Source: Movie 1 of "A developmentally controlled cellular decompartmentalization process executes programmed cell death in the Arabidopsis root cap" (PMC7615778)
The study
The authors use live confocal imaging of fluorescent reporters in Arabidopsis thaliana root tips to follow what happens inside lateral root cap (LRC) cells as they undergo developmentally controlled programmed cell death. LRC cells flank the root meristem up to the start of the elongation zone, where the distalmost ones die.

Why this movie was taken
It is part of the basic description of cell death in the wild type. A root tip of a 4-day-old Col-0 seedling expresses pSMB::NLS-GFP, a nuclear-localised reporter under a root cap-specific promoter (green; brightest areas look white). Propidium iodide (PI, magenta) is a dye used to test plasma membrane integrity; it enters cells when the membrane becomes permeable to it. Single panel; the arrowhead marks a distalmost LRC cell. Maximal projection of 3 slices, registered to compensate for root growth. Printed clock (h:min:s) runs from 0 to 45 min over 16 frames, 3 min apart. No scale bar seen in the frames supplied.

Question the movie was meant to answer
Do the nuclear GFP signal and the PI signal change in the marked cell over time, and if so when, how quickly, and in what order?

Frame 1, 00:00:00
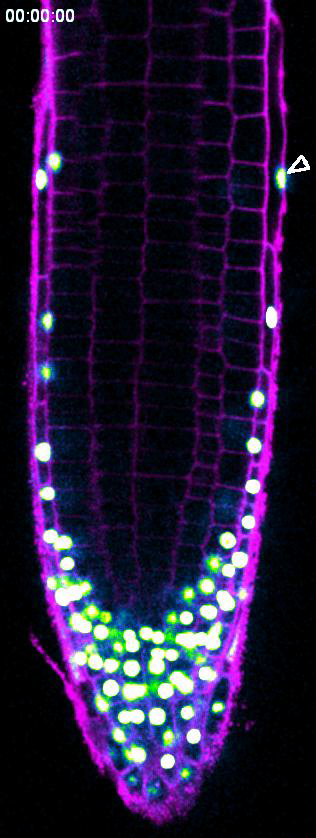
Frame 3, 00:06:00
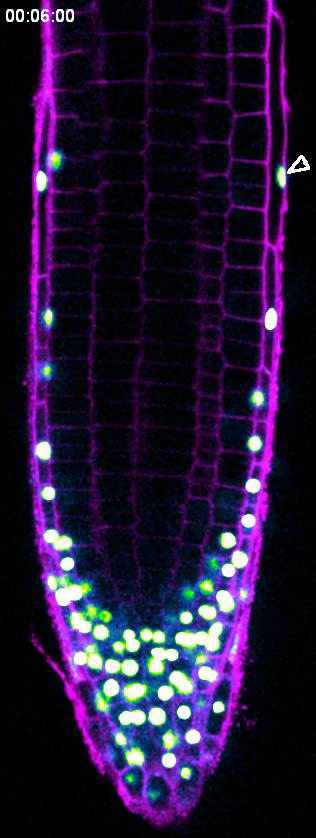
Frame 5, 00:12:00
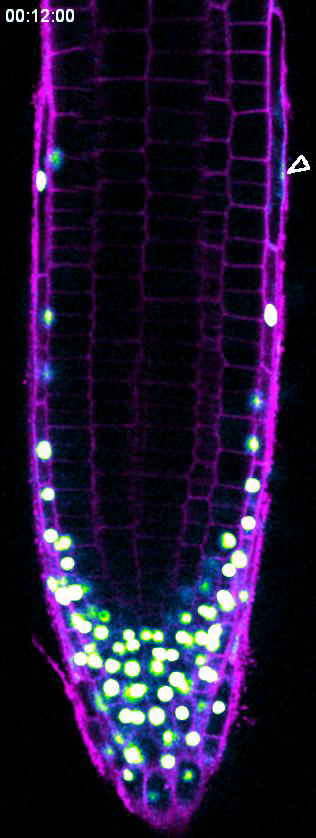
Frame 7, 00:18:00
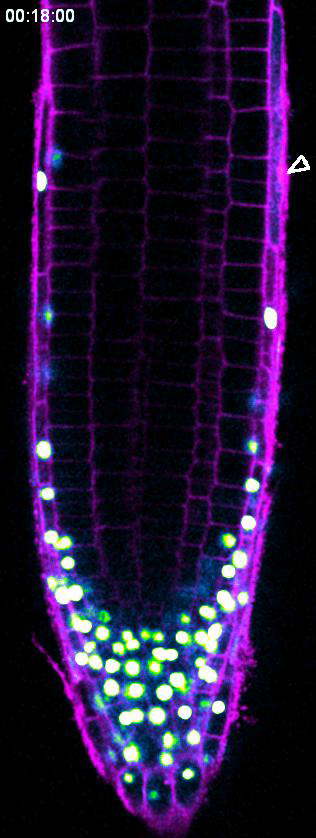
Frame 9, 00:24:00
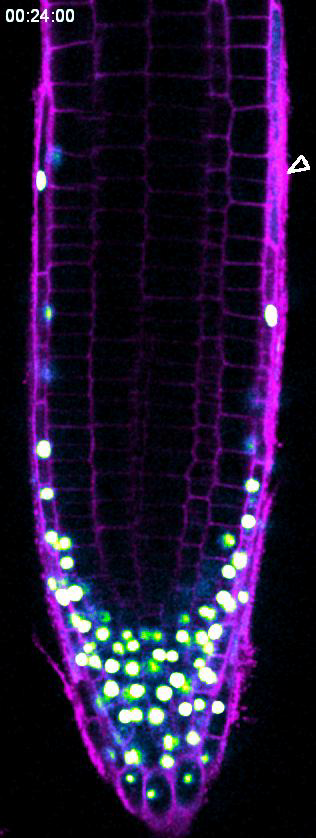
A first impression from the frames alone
Released nuclear GFP goes through two stages: cytoplasmic strips first, then an even fill. Seen: the nucleus is compact at 9 min. At 12 min only a dim remnant is left, and GFP lies in thin strips, strands and against the tipward end around a dark lumen. The strips persist at 15 min, and by 18 min GFP fills the cell evenly. Inference: nuclear retention fails abruptly while the tonoplast still holds, and the vacuole collapses some 3-9 min later. This would put nuclear failure upstream of vacuolar collapse, which is often treated as the executing step in plant developmental cell death. The background asks only about GFP and PI, so the third step is extra information read from the same reporter.

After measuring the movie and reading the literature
Nuclear protein leaks before the vacuole bursts
In a dying root cap cell the nuclear green protein first leaks into the thin cytoplasm around the vacuole and 3-9 minutes later fills the whole cell, which is real but is exactly the sequence the source paper shows, names and counts.

First the limits: there is no independent tonoplast-integrity or vacuole-lumen marker in this movie and nothing was perturbed, so vacuole collapse is inferred from protein filling the cell, and cause is untested.

The observation is real. In the one marked cell nuclear GFP is compact to 9 min. At 12 and 15 min it lies in strips along the outer wall, in a cross-strand and at the tipward end, round a dark lumen. At 18 min it is even. Longitudinal variation falls from 1.8 to 0.6 to 0.09, and the strip-to-core ratio from 2.5 to 0.9; the lumen rises from 12.8 to 34.1 while control boxes barely change. The two steps are 3-9 min apart. The lumen is not fully dark at 12-15 min, display values are saturated and non-linear, and PI onset could not be timed.

The order repeats. In wild-type Movies 2, 3 and 4, 8 of 8 scorable dying cells show a cytoplasmic outline round a dark lumen; 6 fill later and 2 are cut off by the film's end. With the marked cell, 7 of 7 completed cells follow the order. The delay ranges from about one frame to 24-33 min.

The word 'upstream' needs narrowing. In the smb-3 mutant, Movie 8 shows a cell that fills at 6 min with its nucleus compact until 12 min, and Figure 3D plots several of 43 mutant cells with collapse before nuclear breakdown. The same readout can therefore see the opposite order, and nuclear failure is not required for collapse. In wild type, 1 of 27 plotted cells has both in the same frame. What is supported is usual timing in wild-type root cap cells, not cause.

It is not new. The paper defines vacuolar collapse by this readout. Figure 1B shows what looks like this very cell with arrows on each step, Figure 1G-H plots 27 cells, Figure 2A and 2C repeat it, and Figure 8 puts it in the model. The Discussion draws the same conclusion about the vacuole as executioner. A commentary restates it. The suggested tonoplast-marker test was partly done: GFP-VAMP711 becomes soluble at nuclear breakdown, so its readout is confounded (legend only; supplementary images would not open).

One small lead remains: swelling cytoplasmic caps before the fill in 1 of 7 cells.

Verdict: observation confirmed, order supported in wild type, causal reading not, already in the source paper.

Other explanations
1) Strips are wall, neighbour or PI bleed-through. Against: green strips appear only at 12 min and vanish at 18 min while PI wall signal rises. About 0.02. 2) Focus or registration shift makes the fill. Against: fill is bounded by the cell's end wall and persists 27 min; the epidermis box is flat. For: PI rises in the cell below too, so some local change in focus or dye is possible. About 0.02. 3) Tonoplast ruptures together with the nucleus and GFP is just slow to diffuse. Against: dark lumen for two frames here and for about 24 min in Movie 2; in Movie 4 and smb-3 Movie 8 the fill is complete within one 3-min frame. About 0.02. 4) Partial tonoplast leak to small solutes before collapse: not excluded, since GFP reports only protein-sized leaks, and the lumen box does rise slightly at 12-15 min.

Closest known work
PMC7615778 (source, opened): the identical finding, same reporter, probably the same cell, 27 cells; nothing is left as new in the main claim. PMC10980337 (commentary, opened): restates ER and nuclear leakage, then vacuole rupture several minutes later. PMC3466136 (lace plant, opened): DNA fragmentation before tonoplast rupture, nuclear shrinkage after; other species, no nuclear-leak reporter. Not opened, cited in the source: Fendrych et al. 2014 (collapse and PI entry after acidification), Obara et al. 2001 (Zinnia, nuclear degradation after collapse).

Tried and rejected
Wall or PI bleed-through, focus shift, duplicate frames and slow diffusion. PI timing from lumen intensity: dropped, the cell below brightens as well. Box traces in Movie 3 fell with bleaching background, and the Movie 2 lumen box rises only from 31 to 39, so those movies were scored by eye. My earlier Movie 2 delay of 24-27 min was too narrow; it is about 24-33 min. Movie 6 as a negative control: cytoplasmic signal too dim to score even at gain 4; replaced by Movie 8. Searches gave no earlier openly readable report of two-stage nuclear GFP release.

